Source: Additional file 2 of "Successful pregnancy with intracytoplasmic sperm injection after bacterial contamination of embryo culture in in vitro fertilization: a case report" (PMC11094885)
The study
The authors describe two consecutive assisted reproduction cycles in one couple, the first with conventional in vitro fertilization and the second with intracytoplasmic sperm injection (ICSI, one sperm injected into each oocyte). They use photographs, video and microbiological culture to look into microbial contamination of embryo cultures.

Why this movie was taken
In the ICSI cycle, one fertilized human oocyte looked unusual at the pronucleus check in a time-lapse incubator. It was removed from the culture plate, and its zona pellucida (the coat around the oocyte) was opened under a microscope with a microsurgical laser, so that its contents could be examined. This is transmitted-light microscopy with no fluorescent marker described, so colours do not report any label. Single view, 640 by 480 pixels, 344 frames. Frame interval, playback speed, magnification and scale are not given, and there is no printed clock or scale bar. It is not stated how long after the laser opening the clip begins.

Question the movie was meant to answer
What is seen at and around the oocyte once its zona pellucida has been opened, and does it change during the clip?

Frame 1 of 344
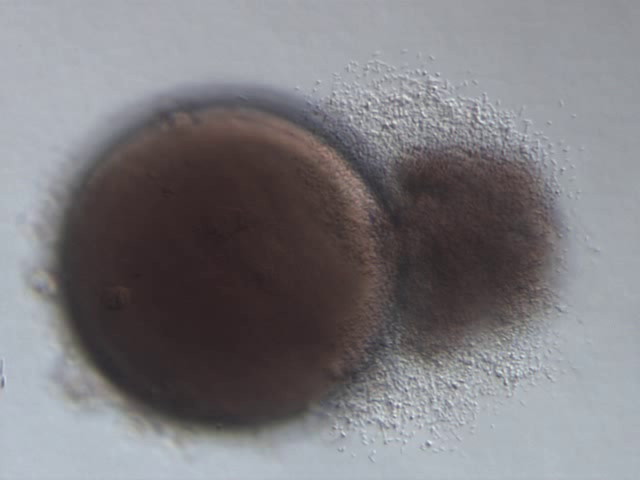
This is a human oocyte injected with a sperm and then breached by laser. The zona pellucida, a porous glycoprotein coat, normally encloses the egg and a narrow perivitelline space, admitting sperm and small molecules but holding back most microbes. ICSI bypasses that barrier, because the needle crosses both zona and oolemma and could carry a contaminant inside. A healthy zygote at the pronucleus check is fairly translucent, with two pronuclei in finely granular cytoplasm.

Here the sphere is dark and nearly opaque, with no discernible pronuclei. In the authors' companion time-lapse, probably of this same oocyte, a granular crescent grows in the perivitelline space around a pale zygote; over about 13 hours the contents darken, swell about 1.4-fold in diameter and stretch the zona thin. The authors label that movie bacterial proliferation. Against one side of the sphere now lies a dense granular mass, probably released through the opening, though the hole is not resolved. Hundreds of fine grains fringe it, while the opposite side carries only adherent bits, probably cumulus cells. A typical grain is about one-fiftieth of the sphere's width, roughly two to four micrometres if the sphere is swollen to about 150, which suits bacteria. Several look like short rods, and one lies alone beyond the fringe. A still frame cannot show motility.

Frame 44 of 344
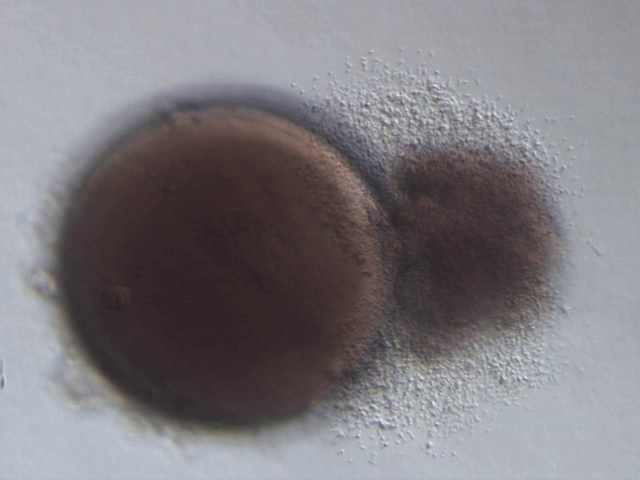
Two of the small rods are swimming, so living, motile cells are among the released material. One, alone beyond the upper fringe, follows a tight curved path almost all the way round a circle about a tenth of the oocyte's width, then straightens and runs into the fringe. Its long axis turns with its course, so it is a true rod, about twice as long as wide and similar in size to the grains. It travels more than twenty times faster than they drift, and heads partly against their movement. A second runs along the oocyte's edge toward the mass. I see no tail, which argues against stray sperm. Bacteria such as E. coli swim in circles near surfaces [PMC4438609], so these are most likely flagellated bacteria, though species cannot be read from a path.

Most grains do not swim. The cloud spreads slowly in all directions, by up to about one grain width, fastest on its far lower side, while the oocyte and the remnants on its opposite face stay still. That fits crowded cells being squeezed from the opening or a heap spreading, with no burst.

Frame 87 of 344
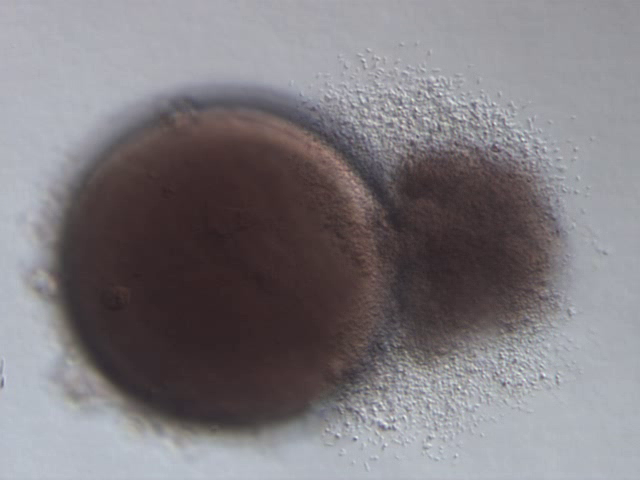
The released cells keep spreading slowly, and their directions show what kind of movement this is. Grains above the mass edge upward, those below edge downward, and the outermost ones move away from the oocyte, by up to about one grain width. The cloud therefore diverges from the mass rather than being carried by a one-way current. Grains on the oocyte's margin facing the mass slide slightly the other way, as they would if some lay on the zona as part of the spreading cloud; others may lie beneath it.

The circling rod has reached the upper fringe and travels along its outer edge until it is lost among its neighbours, and the one at the oocyte's edge disappears where grains crowd the rim. Swimming is thus confined to a few cells. The rest shift and turn slightly among their neighbours, perhaps because they are packed, stuck together, non-motile or spent. The mass keeps its size while its fringe expands, which fits fresh contents pushed through the breach, though a slumping heap could look similar. The oocyte neither shrinks nor collapses.

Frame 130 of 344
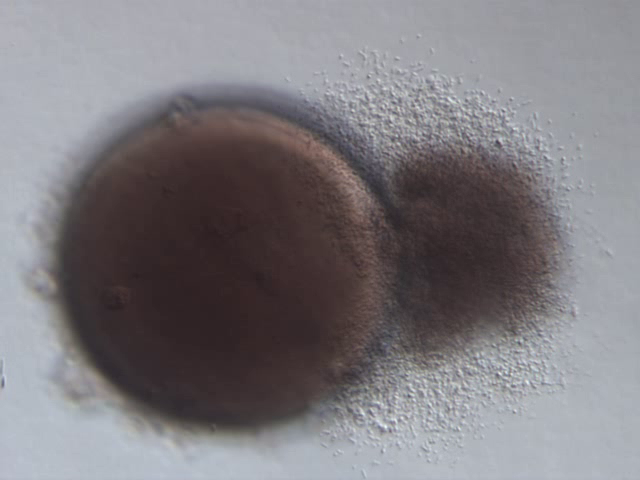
A rod swims out of the upper fringe and away into the medium, perhaps the same one that earlier disappeared there. It moves in a nearly straight line, crossing about a sixth of the oocyte's width in some twenty frames before it fades, probably by leaving the focal plane. Non-motile microbes and inert cytoplasmic granules cannot do this, so at least part of the released population is living, motile bacteria.

The other grains keep dispersing at about the earlier pace, the outermost by up to one grain width. A conspicuous clump in the lower fringe lags, so the spread is uneven; some cells have probably stuck together or to the dish. The dense mass keeps its outline and its core grows slightly darker even though grains stream away from it. A heap that was merely slumping should thin and pale, so a slow supply from within the oocyte now seems more likely, although a change in the heap's thickness or focus could contribute. The oocyte stays round and dark, so any loss is a small share of its contents.

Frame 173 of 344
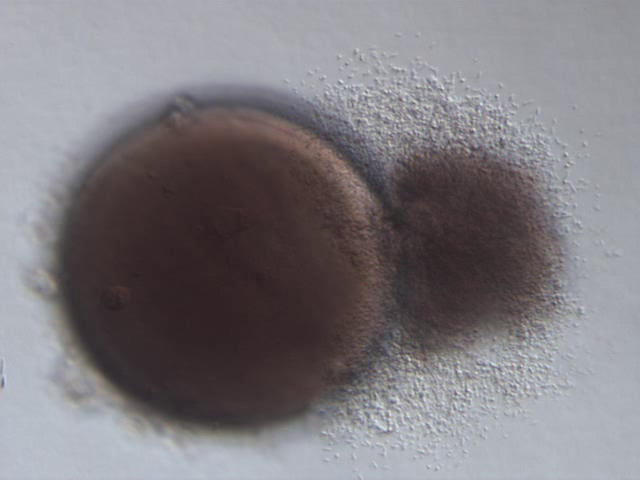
The released cloud is still spreading outward, now more clearly along the axis leading away from the oocyte. Grains beyond the far side of the mass advance a little over one grain width, while those above and below move about half as far. Small groups at the far edge travel together, as if carried by a gentle push, although individual grains shift and turn within them. I find no new rod leaving the cloud here, so swimming remains the exception and the collective spread has another cause.

That bias gives slow discharge from the oocyte more weight, although a heap leaning outward would also move this way. The dense mass keeps its extent and has not paled while shedding cells, which again suggests that it is being replenished. The oocyte remains round and opaque, so it has not visibly emptied. The motile rods seen earlier make bacteria the best explanation for the similar-sized grains moving beside them, most of which are being carried passively.

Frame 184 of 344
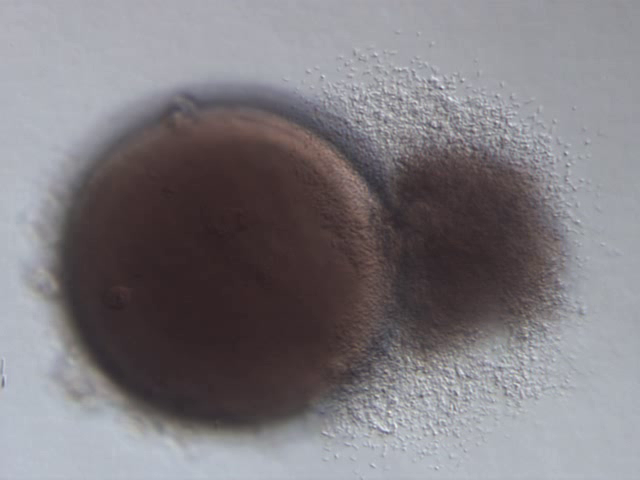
A rod shoots out of the lower fringe, pointing away from the mass, and is gone within about four frames. It is the fastest mover so far, and it leaves on the side opposite the earlier upper escape, so motile cells are not confined to one part of the cloud. It is faint and brief, so I hold this event less firmly than the circling swimmer.

The rest of the cloud keeps expanding at its earlier slow rate, only about a quarter of a grain width over this short stretch and easily missed by eye. Nearly all the grains travel with their neighbours, with none of the runs of the swimmers, so the moving crowd is probably carried by slow discharge or by the heap spreading under its own crowding. The oocyte keeps its outline and opacity. A small rounded body on its face, away from the breach, stays fixed; it is probably a cumulus cell or debris on the zona.

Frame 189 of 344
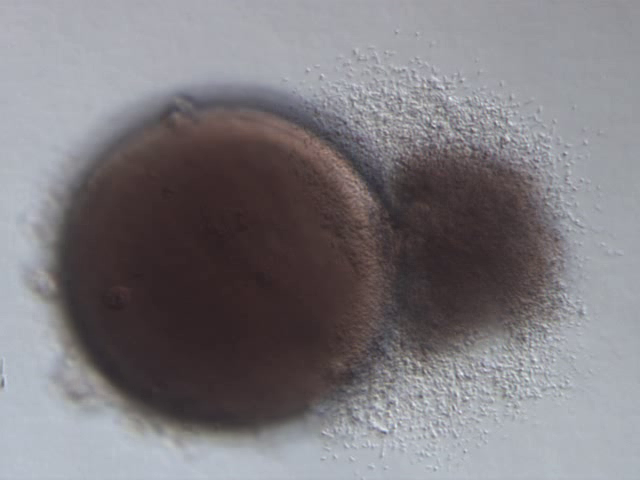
The released cloud barely changed to the eye, but its slow expansion has not stopped. Its grains still separate from one another by about a quarter of a grain width across the cloud, at roughly the pace seen before. The whole view also shifts slightly with focus, which masks this movement at the far edge and explains small differences along the oocyte's margin; these are not swelling, shrinkage or emptying.

I find no swimmer leaving in these few frames, which is too short a stretch to say that motility has ceased. The oocyte's steady outline probably reflects support from the remaining zona and its dense contents. The small rounded body on its face shifts only as focus would move it; a cumulus cell, zona debris or a polar body remnant are all possible.

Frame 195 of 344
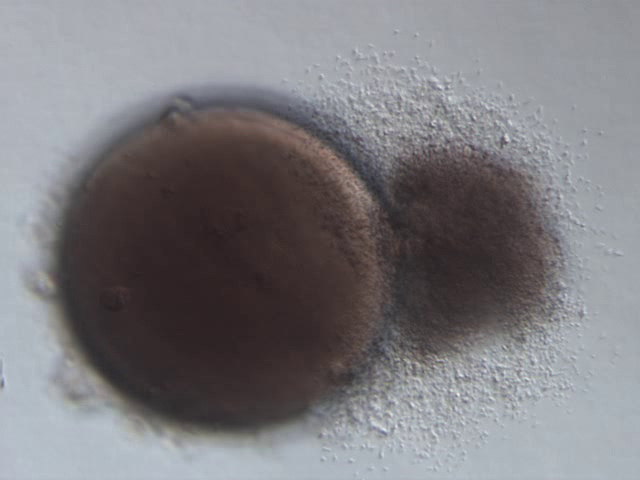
The released cells continue their slow, shared spread, again by only about a quarter of a grain width, while the oocyte stays round and opaque and the dense mass keeps its extent. A slight focus shift moves the whole view the other way, so the outermost grains seem to stand still although they are separating from the rest.

The grainy band along the oocyte's margin facing the mass looks a little crisper, probably also from focus. Its particle-like texture resembles that of the mass, so the same cells may be packed beneath the zona near the breach, although some lie over its outer surface. The band does not stream toward the mass or churn. That does not exclude living bacteria there: cells packed this tightly have no room to run, and the swimmers seen so far were in open medium or along the oocyte's edge.

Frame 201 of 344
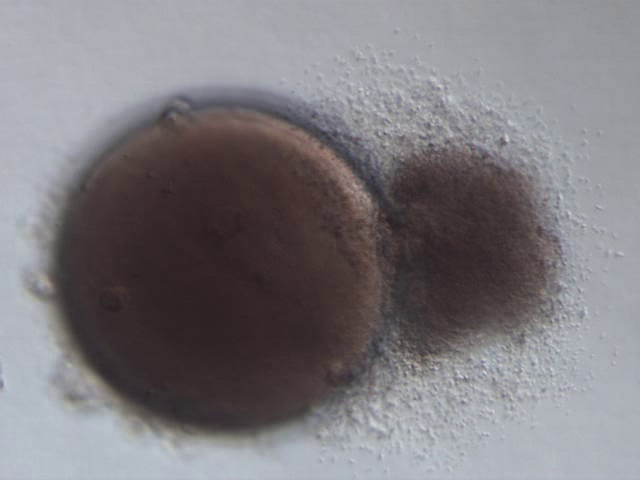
The cloud of released cells is still loosening at its slow, steady rate, by about a quarter of a grain width over these frames. The grains look slightly softer, most likely from focus, so this is not evidence that they are dissolving or lysing. Near the end a small body moves outward among the sparse grains beyond the far side, probably another swimmer, but it is too faint here to be sure.

The contents remain fairly cohesive, as the mass stays packed against the oocyte although nothing visible encloses it on its outer side. Close packing or a sticky matrix could hold it together; many bacteria produce such a matrix, but nothing here reports one. Cohesion would also explain why a population containing motile cells releases them only singly. The small rounded body and the remnants on the zona move only with focus, with no sign of the oocyte deflating.

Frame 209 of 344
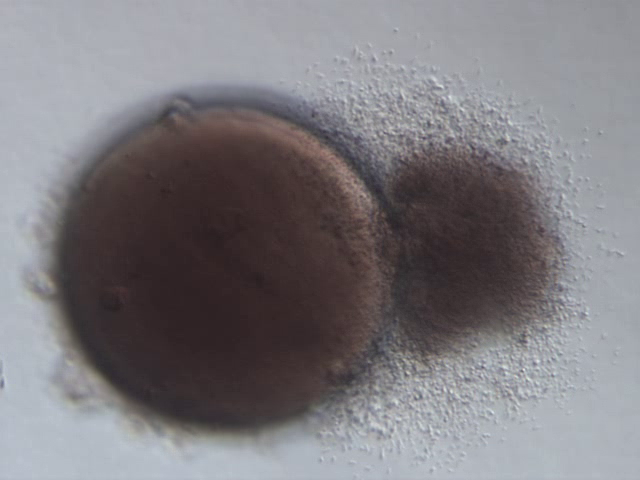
A cell swims straight away from the far side of the mass. A faint body slips past the sparse outermost grains at about three-quarters of a grain width per frame, some thirty times faster than they drift, while those grains move only slightly. A push from the breach would have carried them along too, so this is independent swimming.

The rest of the cloud goes on expanding slowly, by about a quarter of a grain width, while the oocyte keeps its outline and opacity. A small focus shift brings the fringing grains out crisply as separate, compact bodies, which supports the view that their softening was optical and not lysis. As they sharpen, the remnants on the opposite side of the zona blur, so many grains lie at a different level. Some may rest on the dish, but the layer as a whole is still moving and rearranging, so it is not stuck there.

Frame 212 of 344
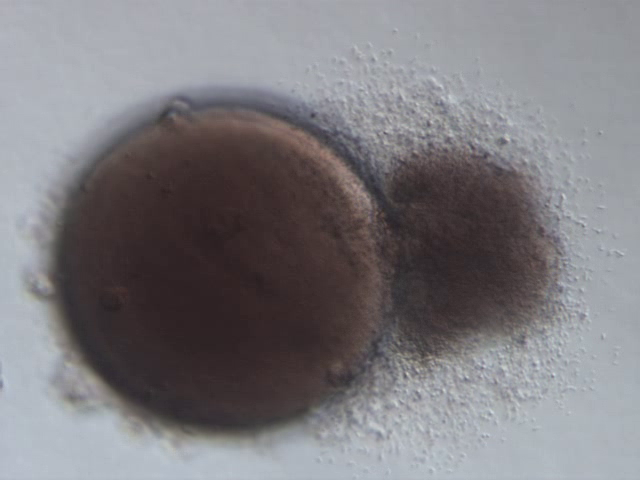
The outward swimmer is still crossing the sparse grains beyond the mass, overlapping the last of them, while the rest of the released material barely changes in so few frames. The oocyte keeps its outline and opacity, and the mass stays packed against it.

Focus shifts slightly again: many fringe grains soften while a few, above the mass and beside the oocyte, turn into compact dark spots. Those few probably lie at another depth or differ in size or refractility, so a single thin settled layer is too simple. A shallow heap, with some grains resting on others or on the zona, fits better. A heap like this can be cohesive and still hold motile cells, since only those at its free surface have room to leave. The small rounded body on the oocyte shifts only with focus, giving no sign that the contents beneath it are moving.

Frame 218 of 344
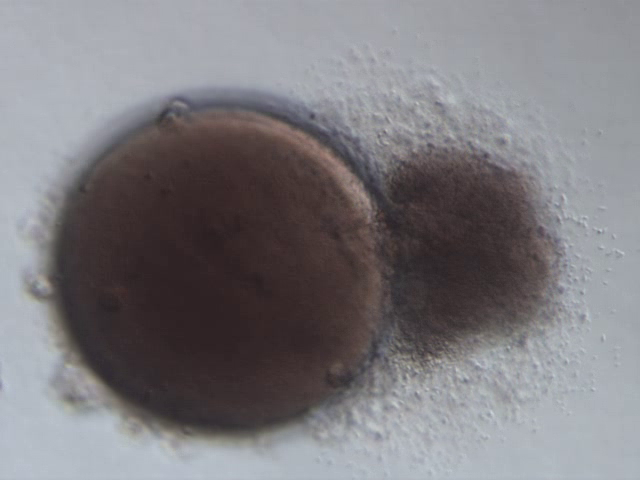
The swimming cell passes the outermost grain, enters clear medium as a small elongated body and leaves the field. Having crossed all the stragglers without disturbing them, it moved under its own power, and it shows that motile bacteria are escaping into the surroundings one at a time.

The remaining cloud still expands slowly, while the oocyte neither deflates nor clears. The focus has moved to another depth: the remnants on the far side of the zona and the upper edge of the mass sharpen while many fringe grains soften. This supports the idea that the mass is a thick heap, with much of the fringe lying at a different level. At its sharpened edge, the mass looks made of tightly packed fine grains, not a smooth cytoplasmic gel, so the loose grains are probably the same material shed from it. A dense bacterial population would pack this way. A second small rounded body near the oocyte's margin, below the mass, also stands out better.

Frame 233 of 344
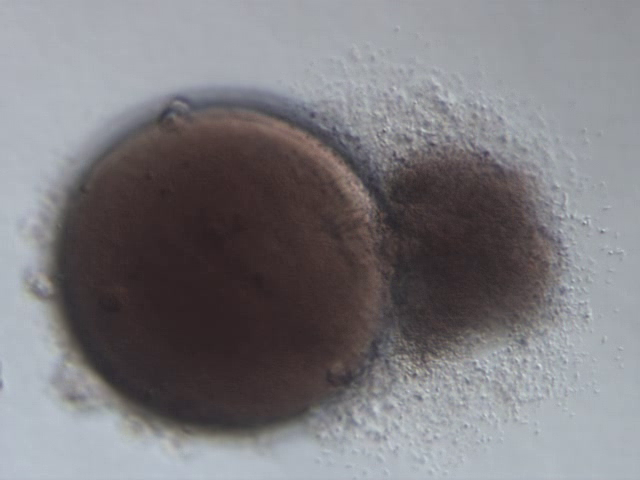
The released cloud keeps spreading, by about half a grain width across its extent, and no slower than before. The oocyte stays round and opaque and the mass keeps its outline, so grains continue to move out through a boundary that itself hardly moves. That balance suggests slow replenishment from behind, although a heap losing height could imitate it.

Focus begins to return to the level of the fringe near the end, and its grains reappear as separate bodies of broadly similar size, with no sign that they have lysed or fused. They are not rigidly held: over tens of frames they shift and turn relative to their neighbours, while remnants on the zona do not. Brownian jostling, weak motility and crowding could all produce that. I find no clear new swimmer in this stretch, so escape is intermittent. The rounded body near the oocyte's margin looks less distinct, which is also probably focus.

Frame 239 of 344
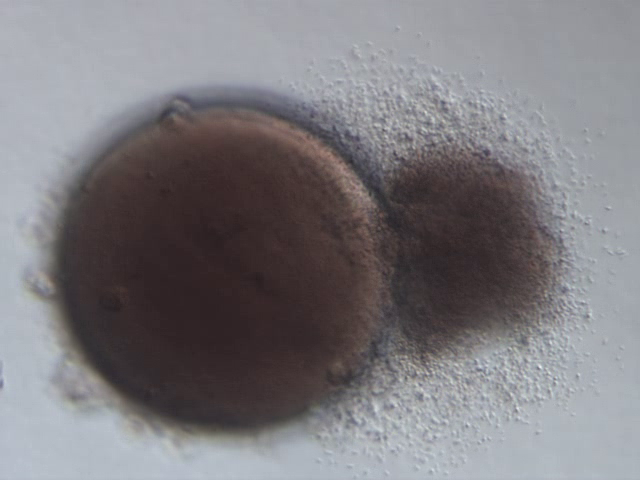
The cloud of released cells continues its slow expansion in all directions. Grains beyond the far side and those above the mass each move outward by a fraction of a grain width, more than the slight shift shared with the oocyte, so this is real spreading rather than movement of the view. It is not simply axial. A trickle from the breach or crowding within the heap would push them equally well.

The fringe above the mass resolves into crisper, compact bodies of similar size, a focus effect that shows no lysis or fusion. No swimmer leaves in these few frames, and the oocyte neither clears nor deflates. The non-swimming majority may be cells that are held, spent or never motile; the movie cannot separate these.

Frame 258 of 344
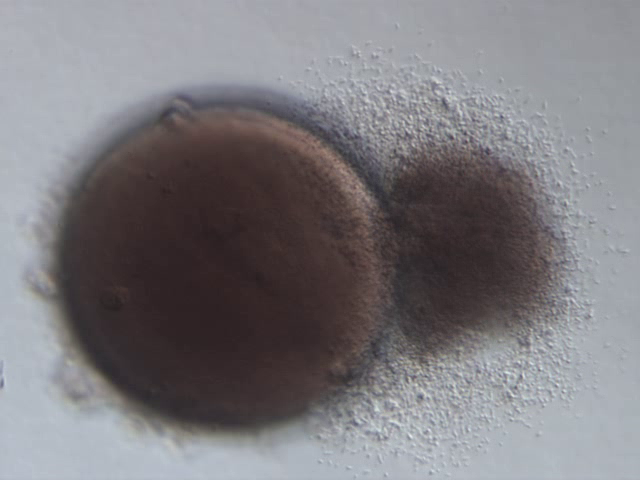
The released material is still creeping outward: stragglers beyond the far side advance about half a grain width more than the oocyte's own small apparent shift, and grains above and below move apart too. The spread is therefore genuine, and focus explains only part of what the eye sees.

A different event begins near the end. A small body enters the field from the open medium above and heads toward the cloud, opposite to the direction in which the fringe there is moving. No outflow from the breach could bring it in, so it is probably a swimming bacterium already free in the medium, perhaps one that escaped earlier.

The upper edge of the mass looks more frayed, with fine grains resolved where it had seemed solid. Its extent hardly changes, so this is probably focus together with slow loosening. The oocyte neither deflates nor clears.

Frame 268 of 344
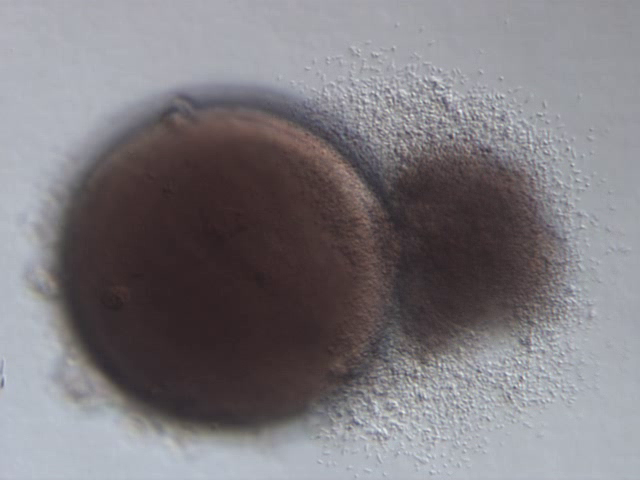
The free-swimming body continues from the open medium toward the upper fringe, at about a third of a grain width per frame. It moves against the cloud's slow outward spread, so it is propelling itself; it is slower than the earlier escapers. Whether it is attracted to the mass or merely heading that way cannot be told from one path.

The cloud itself expands by about a third of a grain width. The far edge of the mass appears to advance more than this, but grains beyond it soften at the same time, so most of that extra advance is probably focus.

The fringe grains stay separate, and many look elongated. Directional optical contrast shades each one bright on one side and dark on the other, which can exaggerate length, but neighbouring grains point in different directions and the circling swimmer's long axis turned with its course, so many are truly short rods. That suits rod-shaped bacteria better than yeast or cytoplasmic granules. The contents of the oocyte neither churn nor clear.

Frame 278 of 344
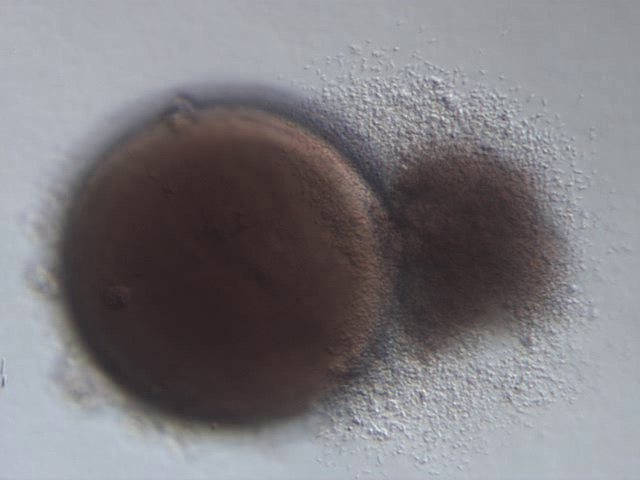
The free swimmer keeps approaching the upper fringe on a smooth, nearly straight course through clear medium, while the cells there move slightly outward to meet it. The cloud goes on spreading by about a quarter of a grain width. Some of the outer grains sharpen while much of the nearer fringe softens, so the last apparent advance of the mass edge was mostly focus.

The mass is still nearly as dark as the much thicker oocyte, so the released material must scatter or absorb light strongly. Ooplasm spilled from a healthy zygote would normally look paler, so densely crowded bacteria fit well; degenerate ooplasm may be mixed with them. The rounded body on the oocyte's face darkens slightly, probably from focus, and gives no sign that the contents beneath it are shifting or draining.

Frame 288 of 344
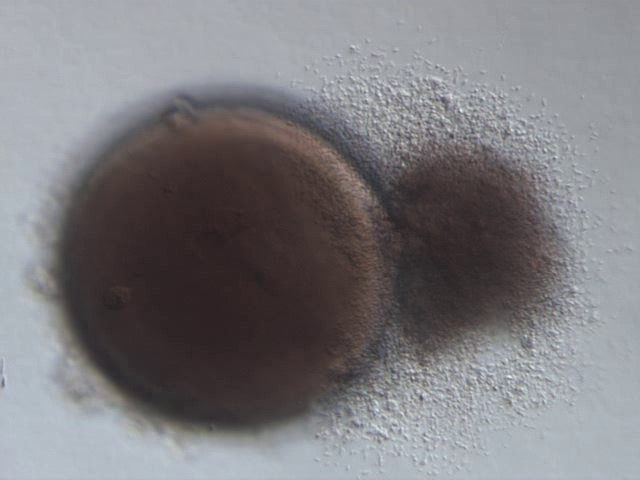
The free swimmer is still closing on the upper fringe, and the cloud is still slowly expanding, by about a quarter to a half of a grain width. The oocyte keeps its outline and opacity. The lower edge of the mass, where it borders a paler gap, looks softer, but this is probably focus and not fresh material filling in.

I can make out no clear perivitelline space between the dark contents and the zona. In the companion time-lapse, probably of this oocyte, the granular material first fills that space as a crescent, then the boundary between crescent and zygote is lost as the whole interior darkens. A space packed with bacteria up to the coat is therefore the likeliest reading, and it could help hold the oocyte round after breaching. Blur around so thick and dark a sphere could still hide a narrow gap, and whether an oolemma survives inside cannot be seen.

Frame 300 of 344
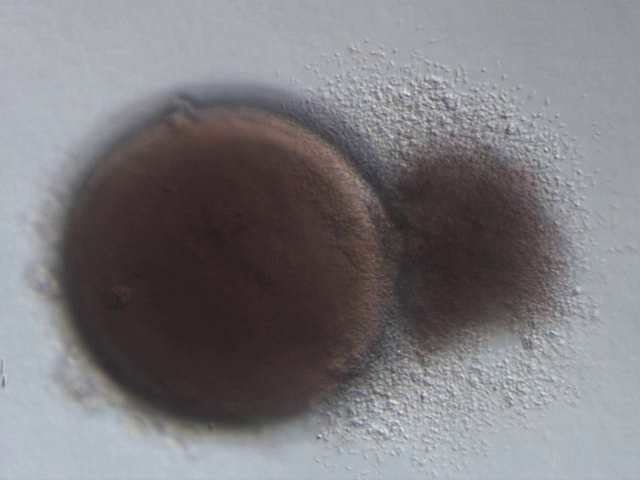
Discharge or spreading has not stopped: the cloud expands by nearly half a grain width over this stretch, at the same pace as before. The oocyte neither deflates nor clears, and the mass stays packed against it, its far edge perhaps slightly fuller from focus. There is no burst, so any pressure left behind the breach is driving only a small, steady outflow.

The swimmer arriving from the open medium reaches the outermost stragglers of the upper fringe, having slowed little on the way. Its steady inward course through a cloud edging outward again separates self-propulsion from passive drift. The rounded body on the oocyte's face looks rough and mottled and stays fixed, so a cumulus cell, zona debris or a degenerating polar body all remain possible.

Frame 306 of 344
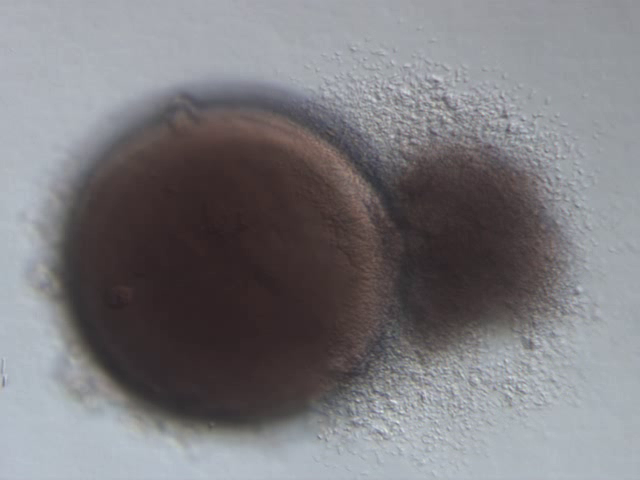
The swimmer passes among the outermost cells of the upper fringe while the rest of the cloud moves outward by only a fraction of a grain width. The oocyte neither deflates nor clears, and the mass stays packed against it, while much of the fringe softens with focus. The rounded body on the oocyte's face shifts by less than a grain width, as focus alone could do, so it does not show the contents moving.

The grains are still confined to the side with the mass, and no new cloud appears around the rest of the oocyte. This fits a zona that still holds its contents everywhere except at one local opening. I also see no cell dividing, but that does not count against bacteria: even fast-growing ones usually need about 20 minutes or more per division, and the clip's duration is unknown.

